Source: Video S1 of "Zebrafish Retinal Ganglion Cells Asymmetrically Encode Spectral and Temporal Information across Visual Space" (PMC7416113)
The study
The authors use two-photon imaging in the eye of living, immobilised larval zebrafish (6-8 days post fertilization) to survey how retinal ganglion cells (RGCs), the output neurons of the retina, behave during light stimuli of different colours and timing.

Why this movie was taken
It is the example raw recording, from the strike zone (area temporalis). RGCs express the membrane-tagged calcium sensor mGCaMP6f under Islet2b (brighter when calcium rises; a few amacrine cells are also labelled). Single greyscale panel, background-subtracted. The scan was bent along the eye's curvature, so the layers look straight: RGC dendrites in the inner plexiform layer (top half), somata in the ganglion cell layer (bottom half). Full-field noise is presented: red, green, blue and UV LEDs flicker independently in a random binary sequence at 6.4 Hz. Recorded at 64 x 32 pixels, 15.6 Hz; plays in real time. No scale bar, clock or stimulus marker is visible in the frames supplied.

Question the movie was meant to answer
Does fluorescence change during the light stimulation, and where and when in the field?

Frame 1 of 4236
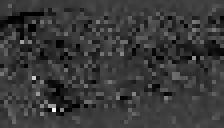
Retinal ganglion cells are the eye's only output to the brain. Their dendrites, in the inner plexiform layer (upper half), collect glutamate from bipolar cells and inhibition from amacrine cells; their somata, in the ganglion cell layer below, integrate that drive and send spikes down the optic nerve. Calcium enters through voltage-gated channels and, in dendrites, probably also through glutamate receptors, so membrane-bound mGCaMP6f reports both local dendritic input and somatic spiking, smoothed over hundreds of milliseconds. A few labelled amacrine cells may contribute. In the strike zone, which larvae use to fixate prey, other work finds UV-sensitive cones especially important. Independent flicker of four LEDs tests which wavelengths, and what timing, drive each dendritic patch and soma.

At this moment no layer-wide response is evident. Across the dendritic layer, isolated brighter and darker pixels intermingle, mostly as expected from photon noise where labelled membrane is dense. Connected dark patches at the layer's outer edge and among the somata on one side lie below the subtracted background; those structures may have lower calcium than average, but the bright pixels bordering the somatic patch also fit a slight tissue shift. A single frame cannot separate these, nor show whether the flicker has begun.

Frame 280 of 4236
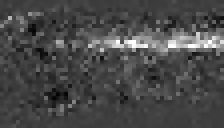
Ganglion cell dendrites at one depth of the inner plexiform layer now hold raised calcium together: a thin mid-depth stratum has brightened across roughly two-thirds of the field, within about 0.5 s of a low that had lasted some 2 s. For the first 3 s or so, labelled dendrites and somata stayed dim and almost unchanging. Then, from about 3.6 to 8 s, the somatic patch and a compact outer spot in the remaining, weaker third flared repeatedly while the stratum changed little; its own alternating rises and dips began at about 9 s. The steady start probably precedes the flicker, and the flares may be a first response to it, although settling tissue or the subtraction at the recording's start could contribute.

Bipolar cells release glutamate at set depths, so full-field flicker probably drives dendrites stratifying there in concert; amacrine inhibition could help end each rise. Labelled amacrine processes could also contribute.

The somatic patch is partly dark now while the stratum is bright, and it flared without a matching dendritic rise, so these somata probably follow different inputs or timing. Without a stimulus marker neither colour nor On/Off preference can be assigned.

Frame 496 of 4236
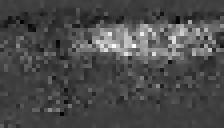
The dendrites' shared calcium rise is no longer confined to one stratum: neighbouring depths of the inner plexiform layer now brighten together as a thick band across the same two-thirds of the field. Over these roughly 14 s the dendrites swung several times. The first rise narrowed to one end, the middle then brightened broadly while that end went dark, and at about 24 s the strongest rise so far filled the stratum, drew in dendrites just inside it and several somata beneath, and had largely gone 0.5 s later. Two deep, broad dips followed before the present rise began in the thin stratum. The stratum thus seems to be one part of a larger responsive population, whose depths join in different combinations, probably as bipolar cells with different colour, polarity or timing preferences are driven by each flicker sequence.

The outermost dendrites are now dark while the middle brightens, which could reflect Off versus On input; but they rose with an earlier broad peak, so a slight inward tissue shift is the likelier cause of that edge. The remaining third stays weaker, though its stratum joined the strongest rise, suggesting sparser labelling or different cells. The somatic patch brightened modestly at that rise but was dark at the earlier broad one, keeping its timing separate.

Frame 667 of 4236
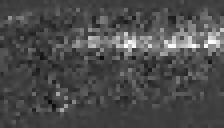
The responsive dendrites swing both above and below their average calcium. Over these roughly 11 s the broad band faded, brightened strongly again at about 34 s, and lost that rise within 0.5 s. About 2.5 s after the peak it reached its deepest low so far, across nearly its full depth. The middle stretch then rose first, the whole band sank again, and one end rose ahead of the middle for more than a second before the entire thin stratum peaked. These lows lie well below the steady level of the first seconds, so this population probably holds some calcium during the flicker. Bipolar cells probably withdraw glutamate, perhaps with added amacrine inhibition, while pumps clear calcium. The thin stratum shows the strongest swings both ways, which fits strong drive but also dense labelling, because subtraction leaves absolute differences.

At the 34 s peak, the outermost dendrites at one end joined the rise, so opposite On/Off polarity is not supported there. The brief alternation of middle and end suggests that neighbouring dendrites at one depth need not share the same input.

The somatic patch hardly changed at the deepest low and brightened faintly at a later one, again arguing against lockstep, although its bright-dark borders could include slight tissue movement.

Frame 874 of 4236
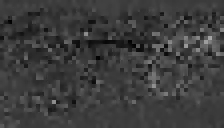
Within the mid-depth stratum, neighbouring dendrites now carry different calcium signals: its middle stretch has fallen below average while dendrites at one end remain raised, about 1 s after both peaked together. Over these roughly 13 s, the band sank deeply, rose strongly twice about 1 s apart, and then stayed low for a few seconds. After a partial recovery towards the end and another deep, broad dip, one of the strongest rises so far filled the stratum within 0.5 s. It faded first in the middle and last at the far edge of the end. Because every dendrite sees the same full-field flicker, this lateral lag probably reflects ganglion cells with different bipolar or amacrine inputs, or different response kinetics, rather than depth alone.

The somatic patch brightened during some dips, was dark at the strong peak and brightened 0.5 s later as that peak faded. Opposite polarity or colour preference could contribute, but the relationship is not fixed and slight movement may add to it.

Beneath the active end, several somata brightened with the strong peak, and a faint, partial outline remains. These cells are probably spiking under drive shared with the dendrites above, although out-of-focus dendritic signal could contribute and no soma can be linked to a particular dendrite.

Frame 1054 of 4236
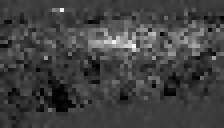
The ganglion cell dendrites now show that their lateral split works in both directions, although middle and end usually move together. Over these roughly 11.5 s, at least four strong rises passed along the stratum, each gained and lost within about 0.5 s, and most of them shared. Between these, the end rose alone with a spot in the weak third, and later the middle rose while the end stayed low. The last strong rise was greatest at the end, and now the middle leads within a broader band. A fixed difference in labelling or responsiveness cannot explain this alternation; different ganglion cells probably weight the LED sequences, or time their responses, differently.

In the ganglion cell layer, the somatic patch has been deeply dark for about 1 s, and smaller, soma-sized spots elsewhere have darkened too, while the dendrites above are raised. With no matching bright borders, sideways tissue movement is a weaker explanation, though a small change of focus is not excluded; these somata are probably spiking less, perhaps because they belong to cells with opposite or slower preferences. Yet the patch partly darkened during a broad dendritic dip as well, so simple opposition still does not hold.

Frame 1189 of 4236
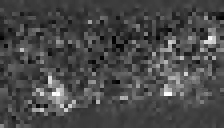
The somata and dendrites are working on different time scales. The somatic patch stayed below average for about 3 s and then brightened, and it has been raised for most of the last 5 s, with brief dark moments in between. In that time the dendrites fell to their deepest low so far, rebounded strongly within 0.5 s, rose again and dipped once more. The patch brightened both during the low and at the rebound, which supports slower or separately driven activity over simple opposition. These ganglion cells are probably sustaining their spiking, with slow calcium clearance in the soma possibly prolonging the signal; but the weak third and many other somata brightened as the change began, so a slight shift or change of focus could contribute.

In the dendritic layer, two broad rises collapsed into that low within about 1.5 s, and the end kept its calcium longer than the middle on the way down. The middle stretch is now patchily low while the end has a small raised spot, so the lateral split persists.

Beneath that end, a soma-sized spot that was dark at the start is now bright. Scattered raised signal lies between it and the dendrites above, but whether they belong to one cell cannot be resolved here.

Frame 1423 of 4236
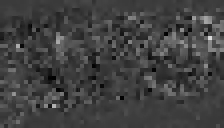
The somata can change faster than I suggested, though still not with the dendrites. This interval opened with a strong stratum-wide dendritic rise that vanished within 0.5 s, while the somatic patch stayed bright for about another second. The patch then dimmed unevenly, was deeply dark about 5 s into the interval, and was bright again, with a partial soma-like outline, 2.5 s later; a second deep dip was brief. Slow calcium clearance is therefore unlikely to explain its earlier sustained signal; continued spiking fits better. The first deep dip coincided with a rise in the middle stretch of the stratum, which hints at opposite On/Off or colour preference, but the patch was raised at the opening peak and at another at about 85 s, so there is no fixed rule.

At the middle stretch's rise, the end of the layer fell dark across much of its depth, so the lateral split was again pronounced, although movement out of focus could contribute to that coherent edge. Stratum-wide rises returned at about 85 and 87 s, the second strong, and the end is now moderately raised.

In the weak third, a small dendritic spot is raised, so that region probably contains active but sparse processes. The bright soma-sized spot beneath the end faded within a few seconds.

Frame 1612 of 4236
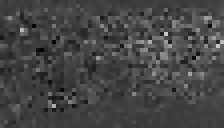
The ganglion cell dendrites' swings again combine shared rises with lateral and depth differences. Over these roughly 12 s, the end rose first, the mid-depth stratum then sank while the outer edge of the layer brightened, and the dip deepened toward the active end after the middle had briefly risen. Two clear rises later filled the stratum from middle to end, the second about 1 s ago, and only a weak, patchy rise remains now. Each was lost within about 0.5 s, as expected if bipolar release is brief and clearance keeps pace. The bright outer edge could suggest opposite On/Off input there, but it also ran along the outer margin of the weak third, and the outermost dendrites mostly rose and fell with the stratum, so an outward tissue shift is the simpler explanation.

The weak third was raised at times when the stratum farther along was low, so it probably contains differently driven cells, not merely sparser label. Beside it, a compact, soma-sized structure near the inner dendritic margin brightened and faded within about 1 s, perhaps one cell's brief activity.

The somatic patch was dark during the first dendritic dip and partly bright at the second clear rise, again breaking simple opposition.

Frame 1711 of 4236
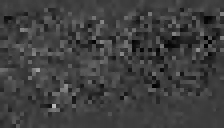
The ganglion cell dendrites recruited the stratum from different starting points within these roughly 6 s. Calcium first rose most sharply at the end region, with a smaller rise in the middle, and 0.5 s later the stratum had sunk well below average from middle to end. A new rise then began in a short part of the middle stretch and, within another 0.5 s, filled the whole stratum through the end as one of the stronger shared peaks. The end lost it first, the middle kept part of it about 0.5 s longer, and after a faint further rise both are low again. This could resemble a spreading wave, but the earlier end-led rise argues against a fixed direction. Neighbouring ganglion cells with different colour weights or response delays are a likelier cause.

During the deep dip, the outer edge of the layer brightened, in the weak third as well as above the stratum. That fits an outward tissue shift better than opposite input to the outermost dendrites, although a shift alone could not produce the stratum's large swings.

The somatic patch changed unevenly throughout, with bright and dark parts side by side, so no clear spiking change can be assigned.

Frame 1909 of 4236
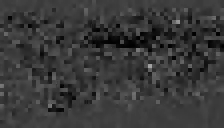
The ganglion cell dendrites went through several large shared calcium swings. Over these roughly 12.5 s, calcium was first mostly low, then jumped within 0.5 s, at about 113 s, to one of the strongest rises so far across the stratum, and had fallen below average 0.5 s later. A new rise began in the middle stretch and spread across most depths of the responsive two-thirds, reaching toward the somata; after a deep dip, a rise about 2 s later was confined to the thin stratum and the outer dendrites. Another dip followed, the whole stratum peaked once more about 1 s ago, and it has already collapsed. The end is now recovering while the middle remains low, renewing the lateral split. Bipolar release probably starts and stops at different depths with each LED sequence, and calcium is cleared about as fast as release ends.

The outer dendrites above the end were raised during one dip, but rose with the stratum at its strong peaks, so slower or differently tuned input, or an outward shift, fits better than opposite polarity.

Beneath the end, a faint soma-sized outline appeared during that dip and then faded, possibly a delayed spiking response. The somatic patch is mostly dark alongside low middle dendrites, again contradicting fixed opposition.

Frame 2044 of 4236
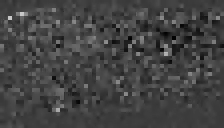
The ganglion cell dendrites produced two shared calcium rises that recruited different depths. Over these roughly 8.5 s, calcium first recovered from the middle dip into a moderate, diffuse rise reaching toward the somata. It returned to near average, then fell broadly. After a partial recovery that led in the middle, one of the strongest rises so far filled the mid-depth stratum, thin in the middle and thicker at the end, while inner dendrites rose only slightly. The end lost it first: the middle was still raised alone a second later, and within 1.5 s both had collapsed. The second light sequence probably drove bipolar cells releasing glutamate mainly at those depths.

During the broad dip, the outermost margin brightened as a thin line along nearly the whole layer, including the weak third. An outward tissue shift explains that edge, so it gives no evidence for opposite polarity.

The somatic patch brightened before the large rise and partly darkened as it faded, but was also dark when dendrites were near average, so the relationship remains variable.

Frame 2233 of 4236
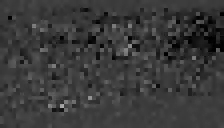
The ganglion cell dendrites reached their strongest shared rise so far. Over these roughly 12 s, calcium first rose in the middle stretch, then plunged far below average from middle to end within about 1 s. After a short partial recovery and another low, the whole mid-depth stratum shone at about 136 s, from the edge of the weak third through the end; 0.5 s earlier it had been near average, and 0.5 s later most of the rise was gone. Bipolar cells at this depth probably released glutamate in near-synchrony. The weak third's stratum joined in, so I drew its boundary too sharply. Just before that peak, a thin bright line along the outer margin suggests a slight outward tissue shift, too small to account for a rise of this size.

A compact spot near the outer margin of the weak third rose with the first, middle-stretch rise and faded by the dip, possibly one local dendritic or amacrine process.

The somatic patch hardly changed at the strongest rise, and was brighter at some moments in the lows before it, so it again has no fixed link to the dendrites.

After several quieter seconds, calcium rose again from the middle through the end and has just collapsed: the end is now deeply low across most depths while the middle keeps a small raised spot. Probably the end's excitation has been withdrawn.

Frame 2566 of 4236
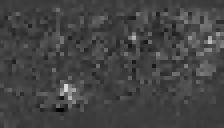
The ganglion cell dendrites reversed their deep low at once: within about 0.5 s the mid-depth stratum shone from the weak third through the end, brightest at the far edge. So fast a return favours excitation withdrawn and restored over loss of focus there. Over these roughly 21 s, a further shared rise about 1 s later gave way to several seconds of smaller swings, with one rise led by the middle. The thin stratum then sank, and at about 157-158 s a run of rises lasting some 1.5 s ended in a strong one that also included outer dendrites. Later rises were more moderate. Now the middle holds only a small spot while the end stays moderately raised, probably because its cells are driven later or clear calcium more slowly.

The outer-margin spot in the weak third rose again with the middle stretch during that run, then faded before the stratum did, so it probably shares only part of that drive.

A compact part of the somatic patch was deeply dark at a moderate dendritic peak, which could reflect opposite preference. But it stayed dark for about 2 s, through the next dip, and has since been bright through a brief rise and another dip. Probably one cell follows its own, slower drive; the dark lower border could include movement. A soma-sized spot beneath the end is also raised, possibly a spiking cell.

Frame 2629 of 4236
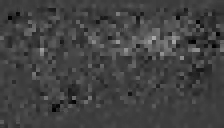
The ganglion cell dendrites reversed from low to high calcium within about 0.7 s. The mid-depth stratum sank first, then brightened strongly from middle to end, stayed raised for roughly another 0.7 s and fell below average just as quickly. Bipolar cells probably delivered a brief, synchronous glutamate pulse; the fast fall shows that clearance can keep pace with withdrawn drive. After another second or so low, the middle is moderately raised again while the end is mostly low, renewing the lateral split.

The somatic patch stayed raised through both the dendritic dip and the peak, then turned dark as the stratum collapsed. Their shared fall argues against the opposite preference suggested last time; sustained spiking under separate drive fits better. The outer-margin spot in the weak third followed the patch here, already bright during the stratum's dip and later dark with the patch, so my link between that spot and the stratum is weaker. Similar input is possible, but a shared cell cannot be traced.

The soma-sized spot beneath the end faded within 0.7 s, consistent with a brief response or noise.

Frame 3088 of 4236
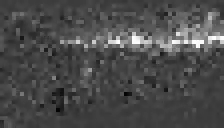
The ganglion cell dendrites have just passed from slightly below average to a strong shared calcium rise within about 0.5 s. For much of these roughly 29 s their swings were among the smallest of the recording, with shallow lows and brief, moderate rises along the thin stratum; the stronger ones came in the last 15 s. The same stratum now shines from the edge of the weak third through the end, with outer dendrites at the end joining. Inner dendrites stay near average and no matching dark line borders the stratum, so tissue movement cannot readily explain the rise. Bipolar cells at this depth probably released glutamate in near-synchrony, after a spell in which the LED sequences probably gave them less concerted drive.

With nearly the whole stratum recruited, the lateral split looks stimulus-dependent: some LED sequences drive both groups.

The somatic patch was brightest early on, for about 1.5 s while the dendrites stayed near average, and is partly dark at this peak. It was also dark or mixed at other moments, so opposite preference remains unproven.

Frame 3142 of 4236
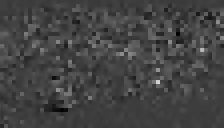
The ganglion cell dendrites cleared that strong shared rise in about 0.5 s, then swung again at smaller amplitude. Once bipolar glutamate release stopped, pumps and buffers must have removed calcium about as fast as the sensor can report. Over these roughly 3.5 s, the middle stretch of the stratum next rose alone while the end stayed near average, so the lateral split returned at once. Both then sank together, and within another 0.5 s a moderate rise spread along the thin stratum, strongest at the end and extending into the weak third, and lasted about 0.5 s before returning near average now. The quick succession of partial and shared rises fits an input set by the current LED sequence.

During the rebound, the outer margin of the weak third shone as a thin line and many somata brightened slightly, so a tissue shift may have contributed.

The somatic patch stayed mostly dark through the collapse and the broad dip, then partly brightened with the rebound, again contradicting fixed opposition. Its deeply dark lower border now could include movement.

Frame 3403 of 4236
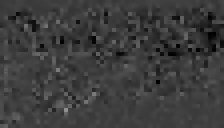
The ganglion cell dendrites kept alternating between shared rises and lows over these roughly 17 s. The thin stratum rose strongly about 2 s into the interval, from the weak third through the far edge of the end, and again with moderate strength some 2 and 5 s later, the last of these strongest at the far edge. It then stayed near or below average for several seconds before another moderate rise about 12 s in, and a final one about 1 s ago has just faded. Each rise was gone within about a second, so bipolar excitation was brief rather than sustained.

Early in the low spell, outer dendrites along most of the layer and patches just inside the stratum were raised while the stratum sank. Because the outer margin of the weak third brightened too, an outward tissue shift probably made that edge; the raised inner patches do not fit such a shift as easily, so differently tuned input there remains possible.

The far edge of the end is low now but joined the earlier rises, so neither lasting adaptation nor focus loss is needed to explain it.

The somatic patch was brighter at some dendritic lows and mixed at others, and now shows a faint soma-like outline, perhaps renewed spiking; its link to the dendrites remains variable.

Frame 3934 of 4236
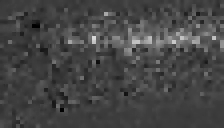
The ganglion cell dendrites have just risen together again, one of many shared rises in these roughly 34 s. The mid-depth stratum shone strongly at about 222 s and again 1 s later, at 227-228 s in a run of rises lasting about 1 s, and at 233, 244 and 249 s, with lows between them that mostly lasted a second or two. A low about 2 s long came before the present rise, which runs from the edge of the weak third through the end, including the far edge. Peaks of similar size from early to late argue against strong bleaching or lasting focus drift. Bipolar cells probably released glutamate in near-synchrony whenever the random LED sequence happened to favour this depth.

Middle and end moved mostly together here, so these neighbouring cells probably share much of their drive; a few rises still led in the middle or the end.

In the weak third, a compact outer spot brightened at moments when the stratum was near average or low and is now dark, suggesting differently tuned input. It was also dark at some lows, so opposition is not strict. The somatic patch likewise darkened both during a low and at one of the peaks, keeping its link to the dendrites variable.

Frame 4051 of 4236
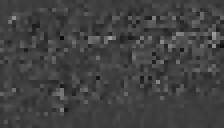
The ganglion cell dendrites swung from below average to one of their strongest rises within about 0.5 s, then returned near average about 1 s later. Over these roughly 7.5 s, the earlier peak collapsed, lowest at the outer end. A moderate rise lasting about 0.5 s then spread across depths, and the stratum sank; the end rose briefly on its own before a deeper shared low. After a partial recovery the stratum shone from the weak third through the end. Synchronous bipolar release at this depth probably explains that peak. Such a bright late response also argues against strong bleaching.

The somatic patch and the compact outer spot in the weak third were both average or dark during the first peak and the start of the moderate rise. Both were bright at the deep low, the patch as a soma-like cluster, and both had dimmed at the large peak. Opposite preference, perhaps Off input, fits this stretch better than before, since the outer inner plexiform layer is traditionally Off (PMC8669161). But the relation has been inconsistent earlier, and in other work most strike-zone ganglion cells carry UV-On signals (PMC7383236), so this is only a possibility. A shared cell still cannot be traced.

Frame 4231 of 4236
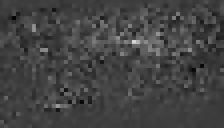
The ganglion cell dendrites end the recording still responding. Over these roughly 11.5 s, a moderate rise at the end gave way within 2 s to a low along the thin stratum, deepest at last in the outer dendrites of the end. Dendrites just inside the middle stretch then stayed slightly raised, fitting differently tuned input, though an inward tissue shift could contribute. The whole stratum then rose strongly three times in about 3 s, the second time as a thick band led by the middle and including outer dendrites, and each rise was brief. It returned near average and sank again about 0.5 s ago. Calcium is now high across several depths of the middle while the far edge lags, so the lateral split persists, probably because different bipolar inputs favour different cells.

The somatic patch changed little during the first low, was partly raised at one of the peaks and brightened at the last low, so the opposite, possibly Off, preference I favoured last time does not hold as a fixed rule.

Calcium therefore changed throughout the recording once the quiet first seconds had passed, most strongly in mid-depth dendrites, but without stimulus timing neither colour nor polarity can be assigned.

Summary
Retinal ganglion cells collect glutamate from bipolar cells on dendrites in the inner plexiform layer, under amacrine inhibition, and their somata turn that drive into spikes. mGCaMP6f reports the resulting calcium, smoothed over time. For about the first 3 s of the 4.5 min, labelled cells stayed dim and nearly unchanging; the somatic patch and a compact outer spot then flared, and from about 9 s the dendrites rose and fell around their average until the end. The strongest changes lie in a thin mid-depth stratum, sometimes thickened by neighbouring depths, and its greatest shared rises came at about 24, 55, 113, 129, 136 and 258 s, the largest at 136 s. The deepest low came at about 72 s. Large swings took about 0.5 s or less, the interval between the moments compared. Middle and end of the stratum moved mostly together (correlation 0.89), the outermost dendrites followed them more weakly (0.6-0.8), and many somata beneath also rose with them (about 0.6), although out-of-focus dendrites could contribute to that. One somatic patch did not follow (0.1). Bipolar cells probably drive these swings by releasing glutamate at particular depths, with amacrine inhibition and calcium clearance helping to end them.

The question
Yes, fluorescence changes, but the movie answers the question only partly. Where is clear: the strongest changes lie in mid-depth dendrites, from the middle stretch to one end of the field, often reaching into the weak third (frames 377, 857, 2129, 4033). Somata change less; the patch is deeply dark at frame 1054 and brightest in the first 8 s. A bright line along the outermost margin more often marks slight tissue movement. When is clear only relative to the recording: a quiet start, then swings every second or so, with no steady decline. The change at about 3.6 s may mark light onset, but there is no stimulus marker or LED trace, so no later change can be tied to a colour or an On/Off preference. In other work, most strike-zone ganglion cells carry UV-On signals (PMC7383236).

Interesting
1. Neighbouring dendrites at one depth usually rise together but occasionally alternate, middle without end or the reverse. They may belong to ganglion cells with different colour weights or delays. I am fairly sure of the split, less of its cause. Repeat one identical noise sequence, then compute each region's response kernel for each LED.

2. The somatic patch does not track the dendrites above it, at the same moment or with delays up to 1.5 s, and at about 67-77 s and 161-166 s it stayed dark and then bright for seconds while the dendrites swung faster. It may contain cells with other inputs, dendrites outside the plane, or sustained spiking. Confidence is moderate, because movement or focus affects it. Label single cells, image dendrites and soma together, and correct for motion.

3. Deep lows often precede strong peaks, which could suggest recovery from adaptation or vesicle replenishment. But lows of similar depth precede ordinary moments, and calcium in the preceding two seconds did not predict peak size, so the LED sequence is the likelier cause. Confidence is moderate, because moments closer than 0.5 s were not compared. Vary the dark interval before a fixed flash while imaging bipolar glutamate release with iGluSnFR.

